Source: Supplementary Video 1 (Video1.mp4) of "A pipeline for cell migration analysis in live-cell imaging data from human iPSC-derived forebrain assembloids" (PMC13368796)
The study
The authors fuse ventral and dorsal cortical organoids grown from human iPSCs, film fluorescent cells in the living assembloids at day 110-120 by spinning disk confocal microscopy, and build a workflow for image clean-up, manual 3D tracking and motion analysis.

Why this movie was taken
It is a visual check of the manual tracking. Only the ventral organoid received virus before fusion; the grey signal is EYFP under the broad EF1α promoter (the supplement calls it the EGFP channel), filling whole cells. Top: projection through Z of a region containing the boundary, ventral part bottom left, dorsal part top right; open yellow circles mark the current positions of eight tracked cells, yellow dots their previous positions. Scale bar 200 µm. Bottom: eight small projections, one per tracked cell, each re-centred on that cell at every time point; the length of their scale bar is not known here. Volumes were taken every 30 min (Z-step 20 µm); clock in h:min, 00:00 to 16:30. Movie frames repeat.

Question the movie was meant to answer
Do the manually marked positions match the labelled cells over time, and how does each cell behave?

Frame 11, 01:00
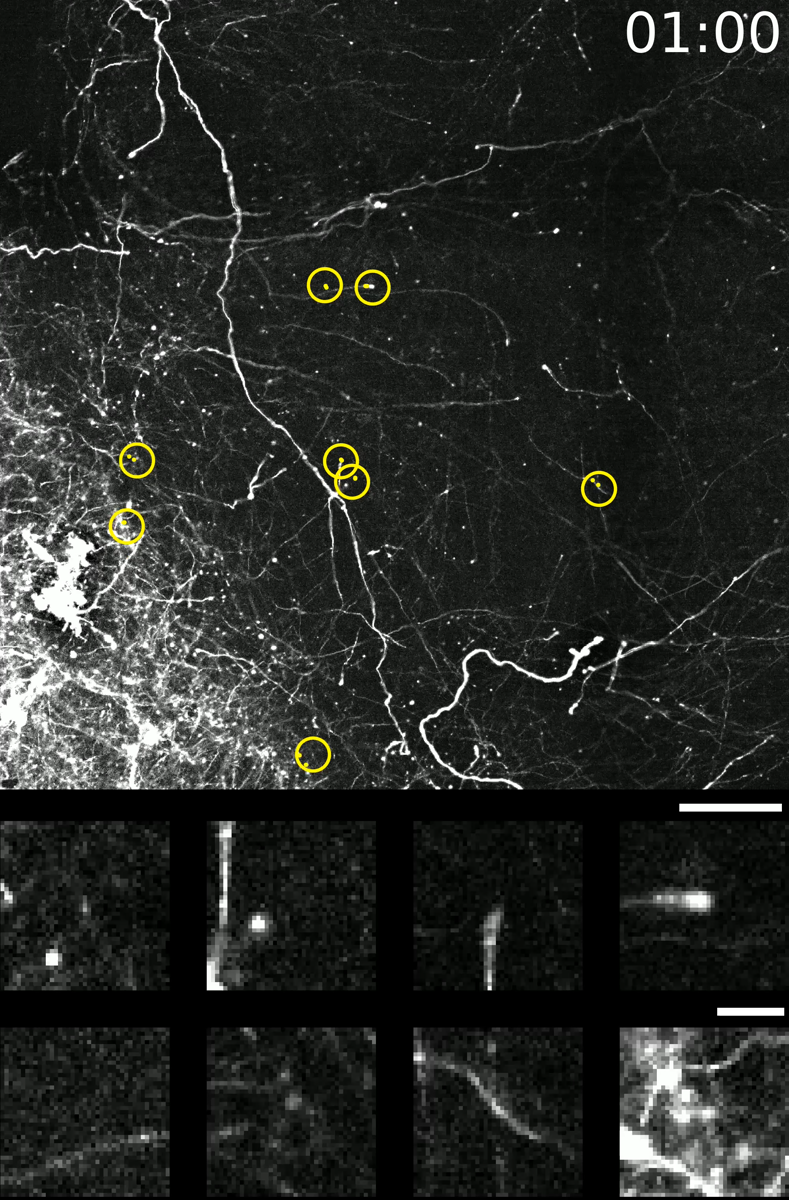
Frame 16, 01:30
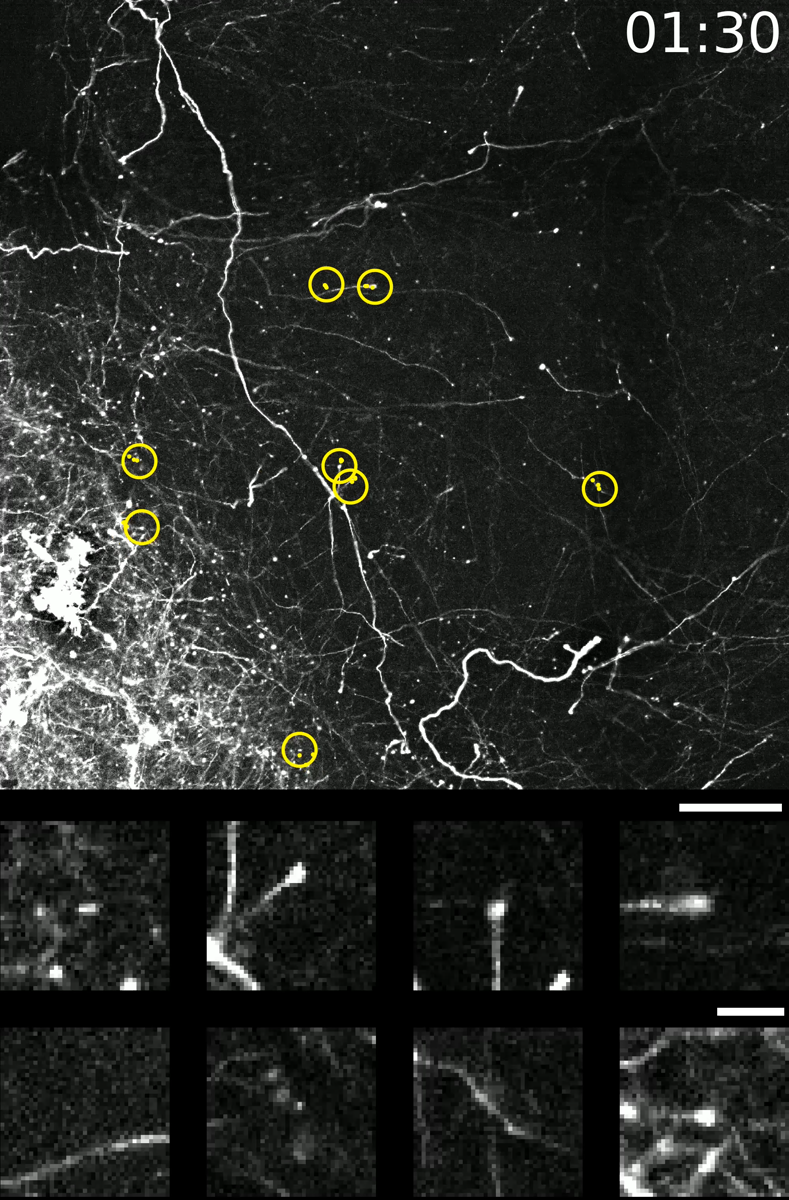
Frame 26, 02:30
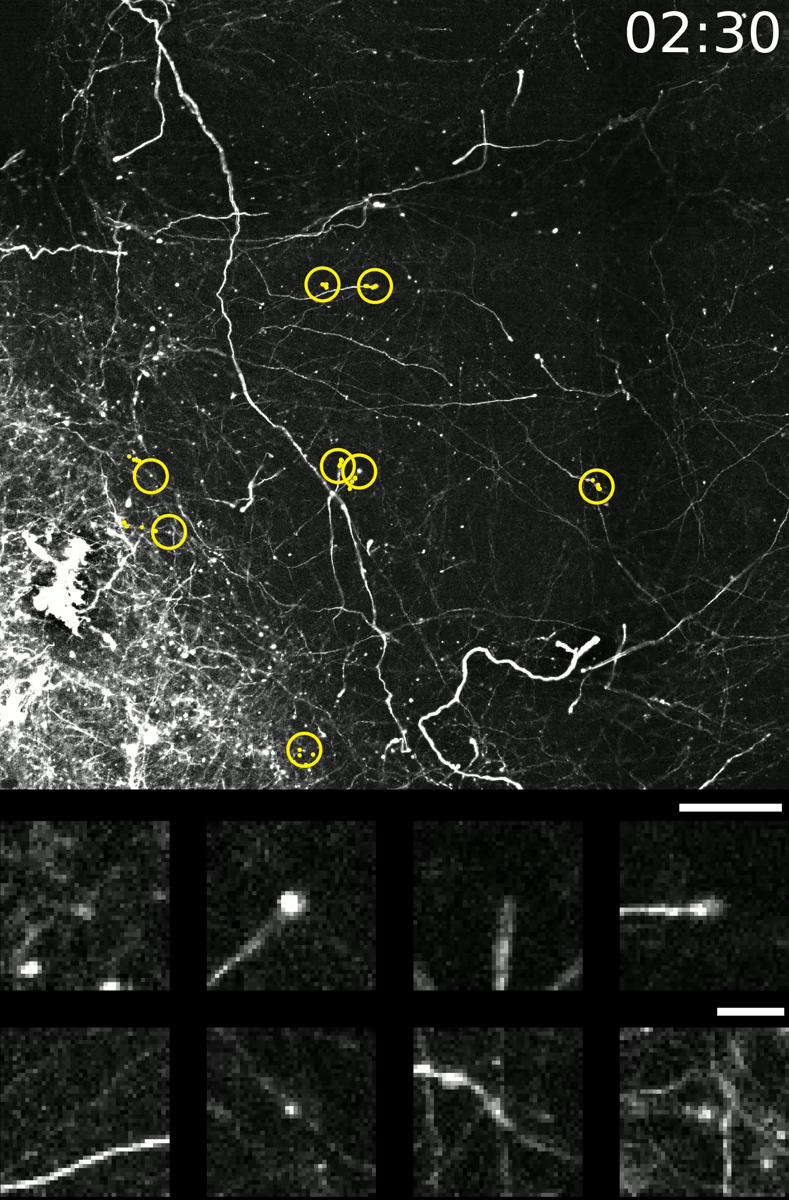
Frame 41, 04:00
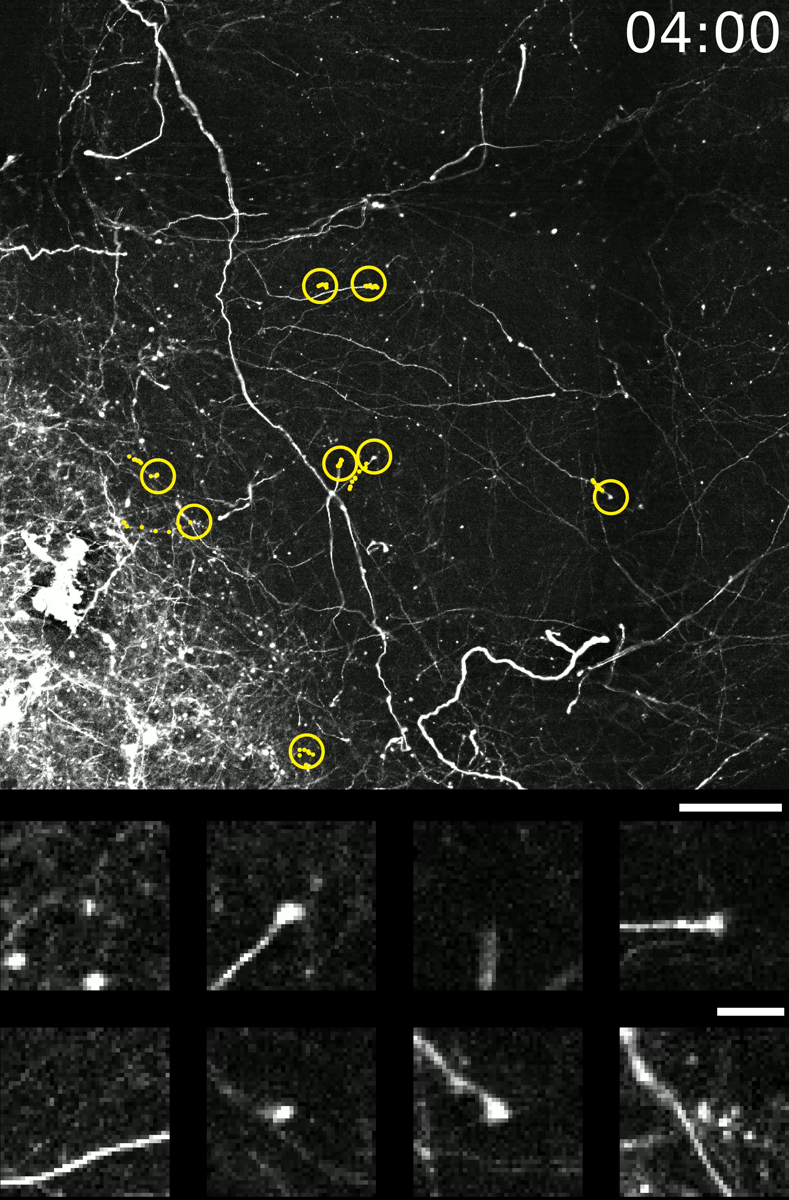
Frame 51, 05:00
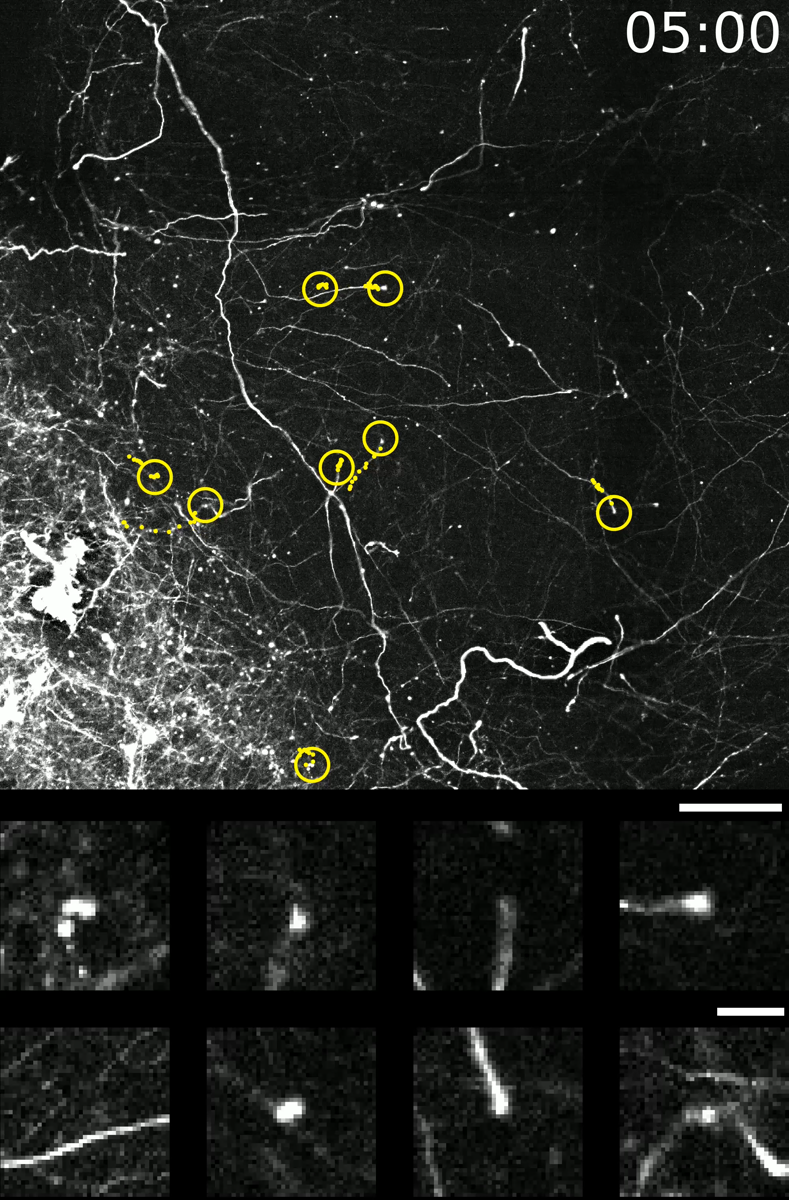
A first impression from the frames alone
Objects tracked as migrating cells behave like the growing ends of neurites. Seen: each object is a bulb or slender tip at the very front of a labelled stalk that lengthens behind it. No resolved soma follows and no leading process runs ahead. Known: a migrating interneuron normally has its leading process in front and withdraws the trailing one. Inference: motion statistics from such tracks would describe neurite growth rather than cell migration. EYFP under EF1α cannot separate the two.

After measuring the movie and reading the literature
Tracked "migrating cells" look like growing nerve-fibre tips
In the movie meant to validate cell tracking in fused human brain organoids, three of eight tracked "cells" (and probably a fourth) look like the advancing tips of long fibres that stay in place behind them, although without a marker for the cell nucleus this cannot be proved.

The decisive tests cannot be run here: the movie has no nuclear marker, and stalks can be followed only in projection. A substitute search for a cell body following each tip worked in one of four tracks; it found none there (real score 5.1, null 8.2, inserted soma 30.3), and had little or no power in the other three. So "no soma follows" is shown for one track and is only an impression for the rest.

What can be seen favours growing fibres. When an interneuron migrates, a leading process explores ahead and the nucleus jumps after it (PMC8634123). A growing neurite is led by its tip and leaves a fixed stalk. In all four named objects the bulb is the front: 10-20 um ahead there is 1-4% of its brightness, behind it 34-55%, and the stalk side is more than twice as bright in 104 of 120 scored time points. Of the 16 exceptions, eight are in the long-idle track.

The path stays lit. More than five hours after passage, 109/165, 97/118 and 92/116 positions are brighter than before in three tracks, but only 20/91 in the long-idle one. Side paths and a synthetic moving bulb with a short tail give 5-24%. Against the reading, fewer than half of positions are brighter at 1.5-4 h in two of the three good tracks, and the synthetic control does not mimic a cell trailing a very long fixed process. Further signs come from single cases: two stalks join one branch point, one tip is at times bulbless, one looks forked.

Mean speeds of 0.45-0.60 um/min are near the 0.69 um/min of axon growth cones tracked in human cerebral organoids (PMC8547956), the nearest known work. Of two other tracks measured, one agrees and one is ambiguous.

The paper says it tracks soma centroids and uses this movie as validation. Its Fig. 3B example does look like a soma, so not all tracks need be tips. It names filament tracing and nuclear labels as future improvements, but not that tips may have been tracked.

I conclude that three of eight tracked objects are process tips at about 0.85, and a fourth at about 0.7. Axon versus leading process, cell type and cause are untested, as are all tracks outside this movie. This is no new biology. It is a specific caution: if such tracks enter persistence statistics or training data, fibre growth is counted as cell migration. A nuclear reporter and 3D tracing of each stalk would settle it.

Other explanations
1. Migrating cell with its soma at the front and a very long, non-retracting trailing process. For: bulb size; persistence alone does not exclude it. Against: almost nothing ahead (1-4% of bulb brightness), stalk anchored at a branch point in 2 of 4, bulb at times absent or forked in 1 of 4 each. About 0.12.
2. Tip of a leading process with its soma far behind; migrating neurons carry growth cones there (PMC10924819). The track would still not be a soma, so this sits inside the "process tip" reading. Against: no follower in track 7, the one track where the search had power; by eye none in the others. About 0.15.
3. OPC or other glial process. EYFP does not exclude it: 46.78% of EYFP+ cells were SOX10+. Against: 400-500 um single unbranched paths are not typical of OPCs (established knowledge). About 0.05.
4. Artefact: focus change, crossing fibres, drift or overlay. Drift correction, overlay masking and side paths argue against it. Below 0.03 for tracks 3, 7, 4; about 0.15 for track 2, whose early circles have no object in them.

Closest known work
Nearest: PMC8547956 (opened): axon growth cones manually tracked in human cerebral organoid slices, mean 0.69 um/min, 7 axons. Same: advancing tips, similar speeds. Differs: deliberately axons, not assembloids, not labelled migration.
PMC13368796 (source, opened): same movie, read as soma tracks.
PMC8634123 (opened): human interneurons in fused organoids show leading-process swelling then nucleokinesis; not seen here, but 30 min sampling may miss it.
PMC13179061 (opened): Dlxi1/2b::eGFP interneurons in assembloids measured by soma swelling; soma-based with a cell-type reporter.
PMC10924819 (opened): growth cone at the leading-process tip of migrating mouse neurons; basis of rival 2.
PMC7642122 (opened): growth-cone splitting and nucleokinesis in MGE interneurons.
PMC10567561 (search result only, not opened).
Left as new: only that 3, probably 4, of the 8 tracks in this published soma-tracking validation movie look like process tips. No paper found in the searches makes this point.

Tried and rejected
Fixed-coordinate kymograph gave low "lit behind" fractions for tracks 2 and 6 (0.32, 0.10), because tissue drifts off the path; repeated drift-corrected. Side paths of tracks 5 and 7 are contaminated by crossing fibres. First follower-soma search saturated: real 47.8-60, synthetic 57.9-60, discarded. Second search works for track 7, weakly for 2, not for 3 and 4. The idea that track 2 sprouts from the fibre beneath it could not be separated from crossing in projection; not claimed. The authors' coordinates and 3D data were not available to me.

